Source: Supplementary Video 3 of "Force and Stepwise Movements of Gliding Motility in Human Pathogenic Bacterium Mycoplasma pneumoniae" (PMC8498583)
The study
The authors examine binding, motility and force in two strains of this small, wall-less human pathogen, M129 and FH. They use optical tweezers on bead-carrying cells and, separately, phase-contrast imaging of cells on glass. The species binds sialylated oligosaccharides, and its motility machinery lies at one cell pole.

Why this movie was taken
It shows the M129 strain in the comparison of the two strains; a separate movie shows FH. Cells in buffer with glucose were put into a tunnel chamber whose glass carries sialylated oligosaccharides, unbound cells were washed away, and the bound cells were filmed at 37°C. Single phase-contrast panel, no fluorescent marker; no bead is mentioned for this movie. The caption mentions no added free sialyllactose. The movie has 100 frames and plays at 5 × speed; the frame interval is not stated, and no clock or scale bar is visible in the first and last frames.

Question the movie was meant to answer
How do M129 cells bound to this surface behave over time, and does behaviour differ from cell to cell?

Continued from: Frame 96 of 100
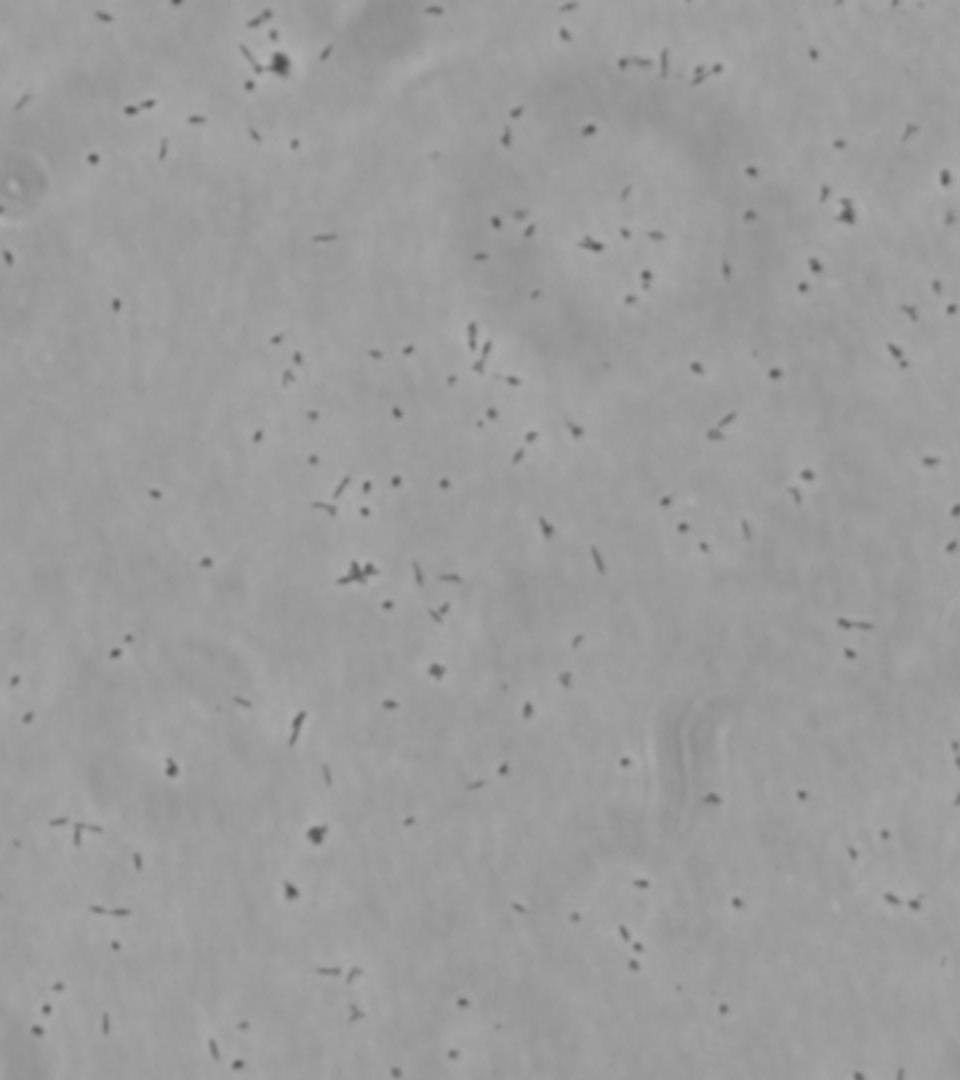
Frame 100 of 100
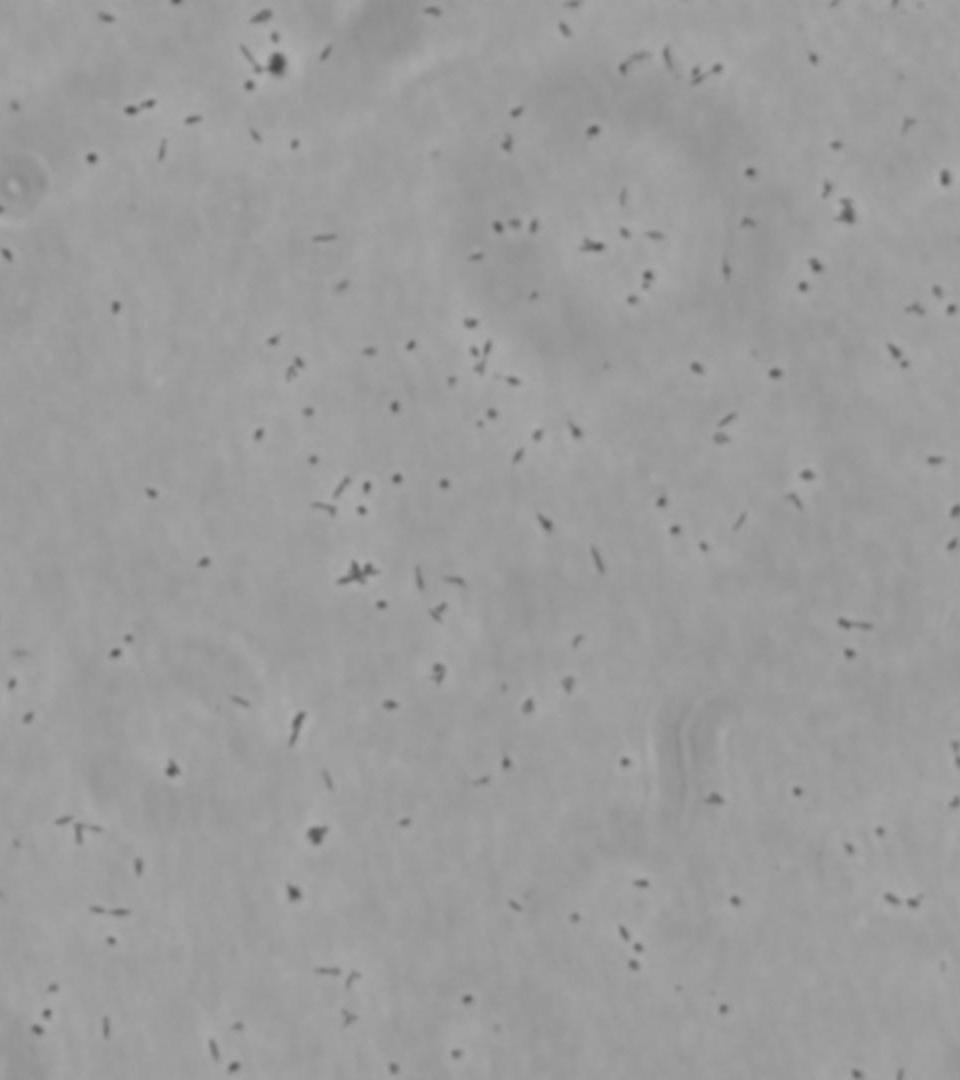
The M129 cells end the movie still gliding, turning and exchanging with the buffer, so their activity has not run down. An elongated body in the central group divides between two successive frames, its upper part turning sharply, and the gap then barely changes. This suggests that built-up tension broke a weak link, unlike the partners that kept pulling apart earlier. Two neighbours to its left close into contact.

The circling slim rod passes vertical to the opposite slant, again turning in the same sense. Below a lone horizontal rod, a faint body appears, sharpens and becomes elongated, but it still jumps by more than a body length in the last step; it has come down near the glass without yet being held. At the ring, a blurred cell moves away and returns between two neighbours, consistent with a loose tether.

The large clump's core, straight chain and several rods hold to the end. Behaviour therefore differs persistently between cells on the same glass, but the movie cannot say whether the holders bind too tightly or have inactive motors.

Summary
M129 cells hold sialylated sugars through adhesins known from other work to cluster at one pole, and probably glide by cycles of catching, pulling and releasing, powered from glucose. About 170 bound bodies are present throughout: singles, pairs and clumps. By frame 8 some cells move in unrelated directions beside fixed neighbours, which rules out stage drift and argues against flow. Of 121 bodies that can be followed from start to end, 72 travel more than about two body lengths and 36 stay essentially in place, with the same split early, midway and late. The farthest movers end about ten body lengths away on fairly straight paths; others curve or loop in either sense. One slim rod circles from the first frame to the last, completing about two turns in one sense. Contacts break and form throughout, and the central clump sheds side-arm cells while its core stays. From about frame 9 onward a few blurred cells jump about far faster than any glider; some land (near frames 34, 45 and 86), and bound cells occasionally blur and leave. The frame interval is unknown, so durations and speeds in real units cannot be given.

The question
The movie answers this clearly for behaviour and only partly for cause. Roughly 60% of the cells followed glide individually, in straight or curved paths, and about 30% stay put. Frames 1, 28, 54, 75 and 100 show this best: isolated singles change position progressively, while the straight two-cell chain, the long isolated rod near the centre and the clump core do not. The difference persists on shared glass, so it probably lies in each cell or its local contact. Holders could bind too tightly, have inactive motors, or be pausing: in other work M. pneumoniae stops gliding while it duplicates its organelle (PMC2759538). Positions alone cannot separate these. In the companion FH movie, only 23 of 108 cells followed travel as far and 73 stay put; its movers cover about half the distance per frame, so M129 is the more active strain if both films share the same interval and magnification.

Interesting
First, holding still is not a feature of long bodies or chains alone: 8 of 23 long bodies and 28 of 98 shorter ones stay put. If some holders are pausing to duplicate their organelle, they need not look different in phase contrast. I am unsure. Labelling P1 or an organelle core protein during filming would test whether holders carry two organelles.

Second, the slim rod does not pivot on an anchor. It moves forward along its own axis with the same end ahead, its rear swings wide, and no point of it stays fixed. I am confident of this path, less so of why it curves; an off-axis or bent organelle is one guess. A labelled organelle would show whether that pole leads and at what angle.

Third, several partners are joined by a narrow waist or thin thread before they part, then either stop or keep moving apart, and at least one such link lengthens without breaking. This could mean contacts yield under motor load, perhaps completing division. Confidence is moderate for pulling, low for division. A membrane label would reveal the threads; depleting ATP should stop motor-driven parting, and free sialyllactose could test whether adhesion bonds hold immobile cells.

